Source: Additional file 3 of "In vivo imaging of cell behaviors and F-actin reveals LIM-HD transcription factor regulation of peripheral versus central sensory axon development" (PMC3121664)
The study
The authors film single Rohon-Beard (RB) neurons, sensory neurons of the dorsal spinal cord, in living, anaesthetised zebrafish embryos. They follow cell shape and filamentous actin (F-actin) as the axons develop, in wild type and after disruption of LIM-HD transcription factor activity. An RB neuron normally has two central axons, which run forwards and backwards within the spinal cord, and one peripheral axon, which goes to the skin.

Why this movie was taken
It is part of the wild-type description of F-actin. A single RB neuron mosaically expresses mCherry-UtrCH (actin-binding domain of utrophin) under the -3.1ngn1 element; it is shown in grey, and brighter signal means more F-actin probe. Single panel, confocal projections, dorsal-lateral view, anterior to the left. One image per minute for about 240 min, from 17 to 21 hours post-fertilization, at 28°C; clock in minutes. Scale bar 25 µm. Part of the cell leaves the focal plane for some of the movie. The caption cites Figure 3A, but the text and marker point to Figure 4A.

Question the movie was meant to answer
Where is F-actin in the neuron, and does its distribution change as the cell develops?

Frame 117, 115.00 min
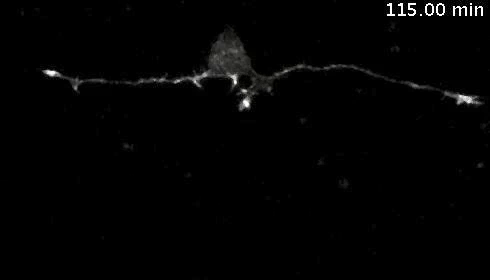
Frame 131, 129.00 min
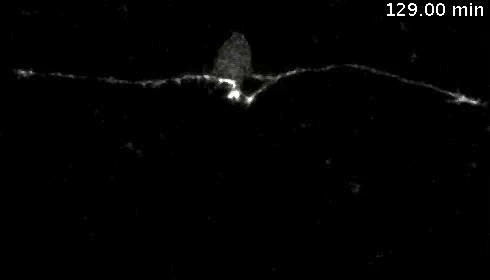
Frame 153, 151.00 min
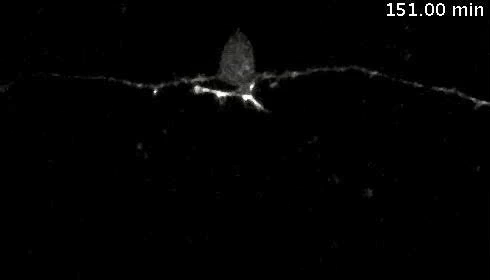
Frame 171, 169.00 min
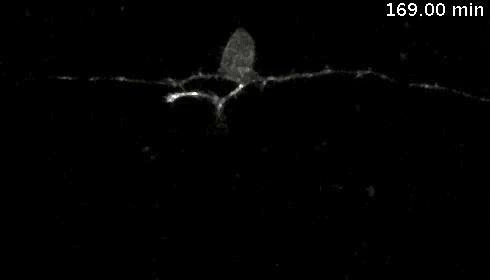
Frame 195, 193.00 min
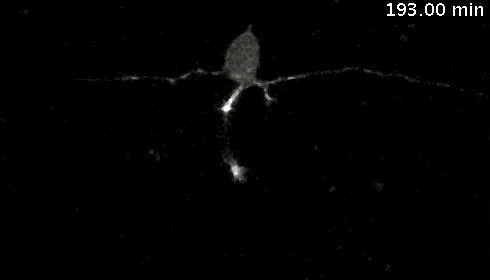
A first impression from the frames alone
Each long-lived losing process approaches another process of the same neuron before it retracts. Seen: the older outgrowth nearly meets the new soma outgrowth at 122-136 min, enclosing a gap, and shortens from 142 min. The anterior arm spreads against its own anterior central axon at about 156-163 min, enclosing another gap, then separates and is gone by 177 min. The third process curls its tip toward the peripheral shaft and its posterior protrusions at 211 min, then shortens after about 215 min. The surviving branch points away from all sibling processes. Established: peripheral arbors of zebrafish somatosensory neurons repel one another, including branches of the same cell, once in the skin. Inference: the same self-repulsion may act earlier, next to the soma, and help choose which outgrowth becomes the peripheral axon. Simple crowding near the soma, competition for material or lack of local adhesion could give the same sequence. Projection cannot show real contact.

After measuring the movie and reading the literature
Losing nerve sprouts touch siblings, but so do survivors
In one filmed nerve cell, three of five lost sprouts met or passed another part of the same cell in projection, but only one withdrew within about five minutes of contact and the surviving sprout was its partner, so the movie does not show that self-contact picks the loser.

The tests that would decide the claim, depth at the apparent contacts and a rate of loss with and without contact across many neurons, cannot be run on one projected movie. What follows is one neuron.

The first reader saw three ventral processes each approach a sibling before withdrawal, and suggested that self-repulsion helps choose the peripheral axon. I find five lost processes. Three meet or pass a sibling in projection; one withdraws within about five minutes of contact.

That one is real. The older outgrowth and the new soma outgrowth become joined by a thin F-actin bridge whose weakest point reaches 130 at frame 135 and falls to 9 by frame 144, while the older tip withdraws and fades. Alone, it resembles contact-induced withdrawal.

The anterior arm does not follow that order. It lies against its own central axon at about frames 144-166 while growing from about 6 to 20 µm, separates, and only then collapses over about six minutes. The ventral branch of the same V is then extending out of focus.

The third process runs about 6-9 µm from the peripheral shaft and comes no nearer than about 3-5.5 µm to its protrusions, depending on threshold. That closest approach does fall within minutes of its turning point, which favours the first reader, but it also coincides with greatest length.

Two losers were missed. A posterior prong passes the older tip, outlasts it, and is lost 12 minutes or more later. A faint anterior branch pointing away from its siblings disappears at frames 193-195, though focus shifts then too. The surviving soma outgrowth was itself partner in the first contact.

In four other movies, viewed as sampled frames, the rule did not appear. In S2 a burst collapses before the rival forms, though a later process collapses beside its own axon. In S7, under DN-CLIM, a lone process withdraws. In S1 branches lie on their own axon and persist. S5 has no comparable case. S6 was not examined.

The source paper reports the selection itself: multiple neurites in 24% of 21 neurons, one leaving the cord while others retract. Figure 4A marks this cell's posterior neurite as retracting, apparently merging two processes. In established arbors, branches of one RB neuron are known to retract or turn on contact.

So the retractions are seen; one contact-like sequence is suggestive; the selection rule is not supported. Crowding plus withdrawal of unestablished neurites is the simplest account, and it is inference.

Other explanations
(a) Contact-dependent self-repulsion contributing to the first retraction only: 20%. For: bridge at frames 131-137, withdrawal about 5 min later. Against: 1 event of 5 losers, no depth, and the partner was not withdrawn.
(b) Self-repulsion as the general rule choosing the loser: 7%. For: 3 of 5 losers meet or pass a sibling, and the third process comes closest near its turning point. Against: the anterior arm grows about 14 µm while touching and shortens only after separating; prong 4 is lost 12 min or more after its encounter; the S2 burst and S7 process withdraw with no sibling near; S1 branches stay against their own axon.
(c) Projection or focus artefact as the sole account of the apparent contacts: 13%. Different depths cannot be excluded for any case. The retractions are real for processes 1-4, which shorten progressively in focus; less sure for branch 5.
(d) Lack of local adhesion or guidance cue: not separable from the leading explanation here.

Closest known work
PMC3121664 (source; opened): the same selection and retraction of supernumerary neurites, attributed to spinal exit; no sibling-contact analysis found.
PMC9596160 (KLC4; opened at passages), the nearest known result: wild-type RB peripheral growth cones that contact another axon, including a branch of the same neuron, retract or turn away; klc4 mutants fasciculate instead. Same cell type and behaviour; differs in being established peripheral arbors, not the choice of peripheral axon near the soma.
PMC2805760 (opened at passages): trigeminal axons repel each other in skin; isoneuronal repulsion mentioned.
PMC5397401 (opened at passages): only cites the relevant work.
Sagasti 2005 and Liu and Halloran 2005: known only through these citations.
PMC2959082 and PMC6491837: search abstracts only.
Left as new: one contact-like bridge followed by withdrawal near the soma, in one neuron, depth unproven.

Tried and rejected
Repeated frames: none. Three larger frame jumps (212, 219, 230) do not alter the sequence. Gap in case 3 tested at three thresholds; values near 20 µm at frames 199, 200 and 202 arise because the out-of-focus shaft is disconnected, and were discarded. Automatic arm-tip and prong tracking failed in isolated frames, so images plus trend were used. Points for case 1 were hand-marked and snapped to the local maximum. Faint branch 5: with the shaft in focus at frames 203-209 no such branch is present, and a separate anterior branch forms from 211, but focus changed at the moment of loss. Not run: depth, a chance level for proximity, a gap measurement in the other movies, S6.

